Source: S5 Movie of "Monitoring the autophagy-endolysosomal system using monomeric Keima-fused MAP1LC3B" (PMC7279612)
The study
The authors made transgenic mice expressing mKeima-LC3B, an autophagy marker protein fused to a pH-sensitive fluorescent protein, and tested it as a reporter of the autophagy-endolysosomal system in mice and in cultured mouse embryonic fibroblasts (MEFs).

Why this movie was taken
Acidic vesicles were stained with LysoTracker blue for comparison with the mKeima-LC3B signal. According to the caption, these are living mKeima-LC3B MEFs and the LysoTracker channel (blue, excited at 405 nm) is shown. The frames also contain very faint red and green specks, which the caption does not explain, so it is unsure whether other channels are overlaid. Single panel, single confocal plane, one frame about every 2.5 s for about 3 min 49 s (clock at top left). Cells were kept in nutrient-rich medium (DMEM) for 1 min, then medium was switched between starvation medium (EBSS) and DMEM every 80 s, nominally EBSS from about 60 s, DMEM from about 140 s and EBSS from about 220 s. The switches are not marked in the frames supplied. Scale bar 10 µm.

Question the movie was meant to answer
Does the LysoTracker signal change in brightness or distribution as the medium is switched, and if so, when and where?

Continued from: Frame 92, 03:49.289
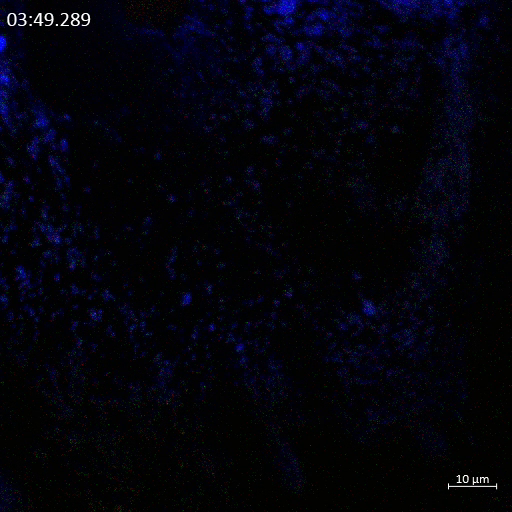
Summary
Fibroblast lysosomes and late endosomes acidify by V-ATPase proton pumping, and LysoTracker accumulates inside them. They degrade material delivered by endocytosis or by fusion with autophagosomes. Here hundreds of small vesicles and a few larger bodies kept broadly the same territories for nearly four minutes, with mostly confined motion and occasional net shifts of 1–3 µm, probably driven by microtubule motors.

Two kinds of LysoTracker change follow the medium switches. The first is abrupt dropout, near 1:03–1:06, 1:13–1:18, 2:21–2:26, 2:33–2:36 and 3:44–3:47, mostly reversed within seconds. Separate cell regions faded along shared scan boundaries, distant bodies shifted about 2 µm in step, and some vesicles sharpened as neighbours vanished, so medium handling moved the sample or focus.

The second is a lasting change in level. After the EBSS exchange, total signal settled about 13% above the late fed level, with every territory above it at 1:33–1:48. After the DMEM exchange it settled about a quarter below the fed level, again everywhere. Slower fading continued throughout. The focal plane also seems to have tilted near 1:30 and 2:38–2:48, trading brightness between upper and lower vesicles.

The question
Yes: LysoTracker brightness changes in step with the medium, while vesicle distribution hardly does. It rises across the field after EBSS (compare 0:58 with 1:48) and falls after DMEM (2:31 with 3:08, when vesicles matched one by one are about a third dimmer). Both lasting changes appear only after the second dropout of each exchange, about 15 s after the nominal switch, which would suit medium being removed and then replaced. I saw no perinuclear gathering or refeeding dispersal.

Handling and focus contributed, but companion movies argue that they are not the whole cause. In other cells on the same schedule, LysoTracker rose in EBSS while neutral mKeima signal fell, and both reversed in DMEM. In cells left in DMEM, LysoTracker declined by about a fifth without lasting steps, so much of the net dimming by the end is probably bleaching or drift. Refreshing DMEM gave no lasting mKeima shift, but that control lacked LysoTracker. One focal plane, saturated bodies and a last exchange cut short leave the size uncertain, and LysoTracker alone does not measure pH.

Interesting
1. The level changes take seconds, whereas starvation-induced acidification by mTORC1 and V-ATPase assembly has been measured over tens of minutes [PMC9385660]. Ions, pH or temperature of the media may act directly on cytosolic and vesicle pH. Confidence is moderate. EBSS with amino acids restored, matched for pH and temperature, and a ratiometric lysosomal pH dye with bafilomycin would test this.

2. A crescent-shaped acidic body appears at 2:23 and persists faintly at 2:26. It may be a large lysosome or amphisome with dye confined to its rim, or one cut off-centre. I am fairly confident it is a real structure, but not of its identity. Fast z-stacks with LAMP1 and mKeima-LC3B labels could distinguish these.

3. Neighbouring vesicles differ in mobility: one small vesicle apparently travels about 3 µm after 3:08, while larger bodies mostly creep. Tethering or motor recruitment may vary between vesicles. Confidence is moderate, because identities could be confused at 2.5 s sampling. Faster 3D tracking, with nocodazole or dynein inhibition, would test this.

4. The faint second signals lie on LysoTracker vesicles generally, not only a few. Their two parts keep a constant ratio when the medium changes, unlike mKeima in the companion movie, so crosstalk, autofluorescence or file compression is likelier than an mKeima readout. Confidence is low; the raw channels and mKeima-negative MEFs would decide.

